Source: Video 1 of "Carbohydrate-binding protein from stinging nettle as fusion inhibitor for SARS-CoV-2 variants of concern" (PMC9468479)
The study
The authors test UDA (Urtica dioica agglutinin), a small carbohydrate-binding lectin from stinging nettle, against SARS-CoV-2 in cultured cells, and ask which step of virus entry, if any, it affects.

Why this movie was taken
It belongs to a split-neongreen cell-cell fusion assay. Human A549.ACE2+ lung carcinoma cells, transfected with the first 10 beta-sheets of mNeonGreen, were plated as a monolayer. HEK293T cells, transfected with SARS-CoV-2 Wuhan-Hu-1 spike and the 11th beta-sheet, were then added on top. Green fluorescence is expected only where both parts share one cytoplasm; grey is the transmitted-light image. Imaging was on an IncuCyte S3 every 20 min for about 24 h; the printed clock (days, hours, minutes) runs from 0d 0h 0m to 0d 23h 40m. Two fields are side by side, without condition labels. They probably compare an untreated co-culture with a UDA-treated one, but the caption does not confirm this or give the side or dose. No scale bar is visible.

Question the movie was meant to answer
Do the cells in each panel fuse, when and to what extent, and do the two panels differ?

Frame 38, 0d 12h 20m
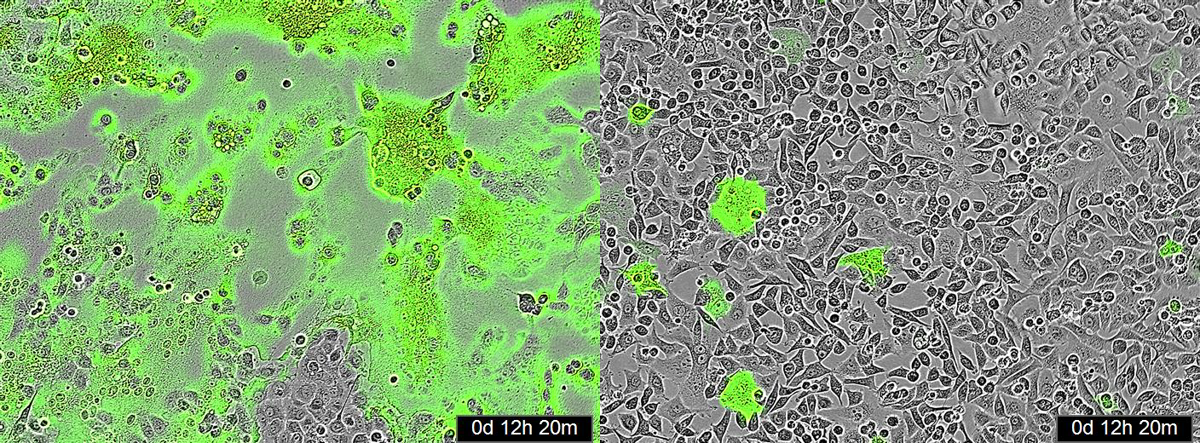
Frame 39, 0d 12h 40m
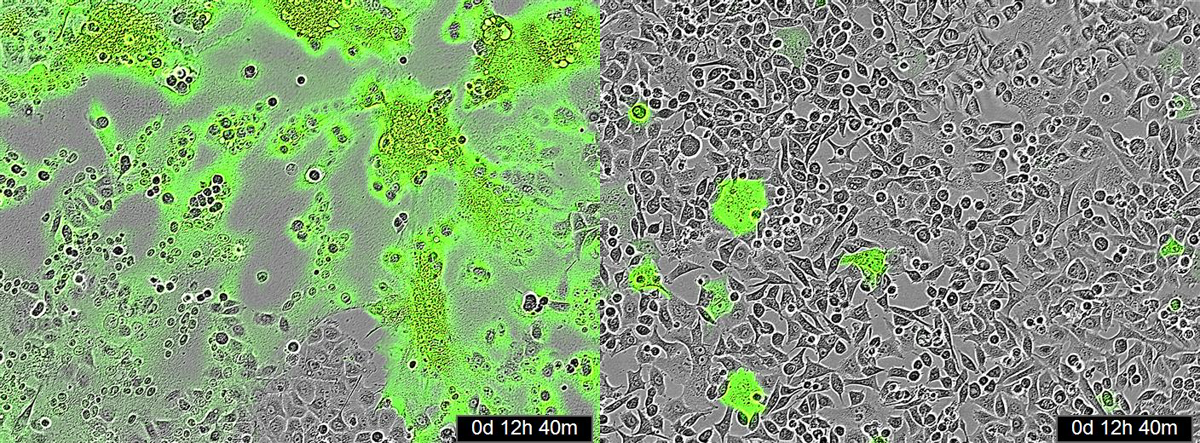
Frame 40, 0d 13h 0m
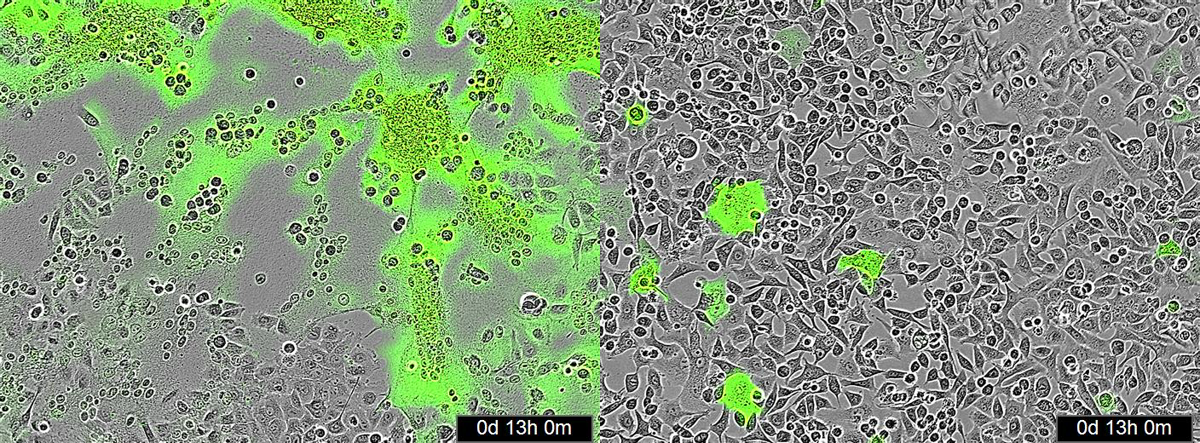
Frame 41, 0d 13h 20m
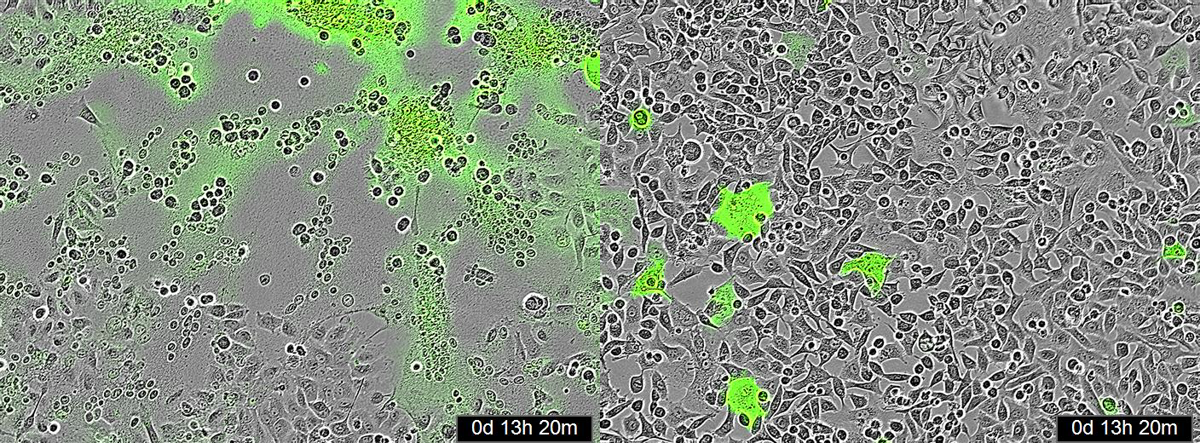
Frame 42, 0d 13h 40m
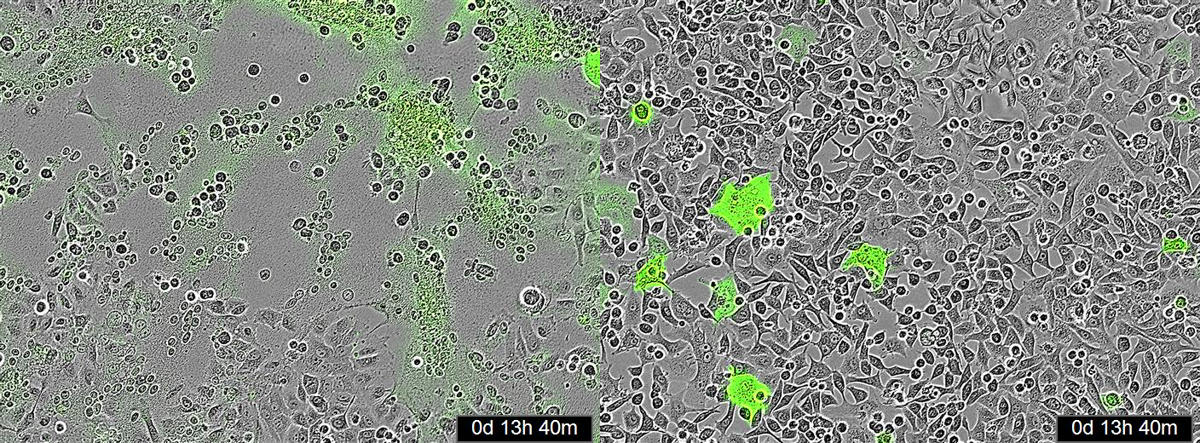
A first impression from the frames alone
Nuclei condense about one frame before mNeonGreen is lost. Seen: at 12h40 nuclei in the mass are faint and lie in loose rows. At 13h0 many are small, sharply rimmed ovals packed like cobbles, while surrounding mNeonGreen is still strong. At 13h20 the signal is largely gone and the ovals have barely moved. The notes treat condensation and signal loss together. Inference: a nuclear or osmotic/ionic change comes first and escape of soluble protein follows, so death may have two steps (small permeability or a death programme, then larger rupture) rather than one tear. A fixed order across compartments would constrain the mechanism more than the collapse itself does.

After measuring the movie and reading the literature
Giant-cell nuclei sharpen and freeze before contents leak
When the giant cells made by the coronavirus spike protein die in this one field, their nuclei turn dark, sharp and motionless while most of the green protein in the shared cytoplasm is still there, and most of it is gone about 20 minutes later, although both changes may start within the same 20-minute gap.

What cannot be tested comes first: one field lyses, there is no second movie, frames are 20 min apart, and no nuclear, permeability or caspase marker exists. Nuclear area before the event could not be measured, because both a radius fit and an oval detector fail on the faint early nuclei. Cause is therefore inferred throughout.

What is seen is solid. In the untreated field (side given in the supplement), pale flat nuclei at 12h0-12h20 become dark haloed ovals by 13h0. The detector finds 0, 0, 2, 9 and 14 in the mass over frames 37-41, with green at the ovals still 83 at frame 40 and 23 at frame 41; 9 of 9 stay in place, although only 2 of 5 are re-found in the column foot. Motion gives an independent test. In 10 of 10 regions the phase pattern freezes with 61-98% of peak green left, whereas bordered cells and the right field show no such step. Contrast half-times agree, 10 of 10, also after a trial correction for display compression. Focus and drift are excluded.

The stronger claim, a fixed order across compartments, does not survive counting. Of 102 tiles 71 freeze before half the green is lost, 20 in the same frame and 11 after; corrected, 56, 30 and 16. The first 20% of the two changes overlaps within one interval, and in the mass the order reverses after correction. About a fifth of the regional green has already gone at frame 40. Upper-left early texture is granular cytoplasm, not nuclei, so the longest leads are not nuclear.

Green brightens at frame 40 in nucleus-free cytoplasm below the column and beside the ovals. Displacement by contraction, or swelling, could do this; I cannot separate them.

I conclude that in this field arrest and nuclear sharpening run ahead of bulk protein loss. Two permeability steps are possible, but one gradual leak, with nuclei responding fast and a wide protein pool draining slowly, fits at least as well.

The source paper plots the green drop and attributes it to lysis (Supplementary Fig 5B) without mentioning nuclei in the passages read. The nearest paper opened, PMC8384103, shows such syncytia die by caspase-9/3 and GSDME and rupture near 12 h. Protein loss minutes after first permeability is known, and macrophage nuclei condense with rupture. What is left as new is only the relative timing in a spike syncytium. Minute-scale imaging with a nuclear marker, an impermeant dye and caspase inhibition would decide.

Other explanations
1. One gradual leak with readouts of different speed (0.4): nuclei and motility respond at once to ion and water flux while a wide protein pool drains over 20-40 min. FOR: overlapping onsets, about 20% regional loss already at f40, 20-30 of 102 tiles simultaneous. AGAINST: nothing decisive at this sampling.
2. Retraction and unmasking (0.2 as main cause): the syncytium contracts and thins so nuclei stand out without condensing. FOR: compaction f37-39; early upper-left texture is granules, not ovals. AGAINST: ovals become dark and haloed; pre-event area could not be measured.
3. Refractive-index contrast after protein loss (0.1 as sole cause). AGAINST: sharpening about 70% done with 69-83% green left; it would not freeze motion.
4. Display compression delaying apparent green loss (0.1 as whole cause): weakens the result (71 to 56 of 102 tiles) but does not remove it; region half-times stay ordered 10 of 10. The real display curve is unknown.
5. Focus or drift: excluded.

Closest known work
Nearest: PMC8384103 (opened): spike/ACE2 syncytia bubble, rupture near 12 h and die by caspase-9/caspase-3/7/GSDME. Same kind of system and outcome. What is left as new: the order of nuclear sharpening and arrest relative to protein loss (its own movie was not seen).
PMC6294780 (opened): macrophage pyroptosis; ion flux and swelling precede rupture, nuclear rounding and condensation coincide with it. Same staged death; not syncytia, nuclei not early.
PMC5682879 (opened): cytosolic fluorophores start to leave 4-5 min after small-dye entry. Same small-then-larger leak; single macrophages, no nuclear shape.
PMC8720079 (opened): dextran influx before nuclear dye staining, efflux with staining, in secondary necrosis. Same staged permeability; no nuclear shape.
PMC9468479 (source): lysis only.

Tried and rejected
Global focus change. Drift. Texture metric choice (sd, variance, dark fraction agree). Display compression as the whole cause. Automatic nuclear radius: failed on faint early nuclei. Oval detector: works on live round cells in the right field and on f40-41 ovals, but finds none at f37-38, so it cannot give a size change. First registration script errored, redone. A fixed order in every compartment: rejected (11 of 102 tiles reversed, 20 simultaneous). Eight searches gave no paper on this order in viral syncytia.

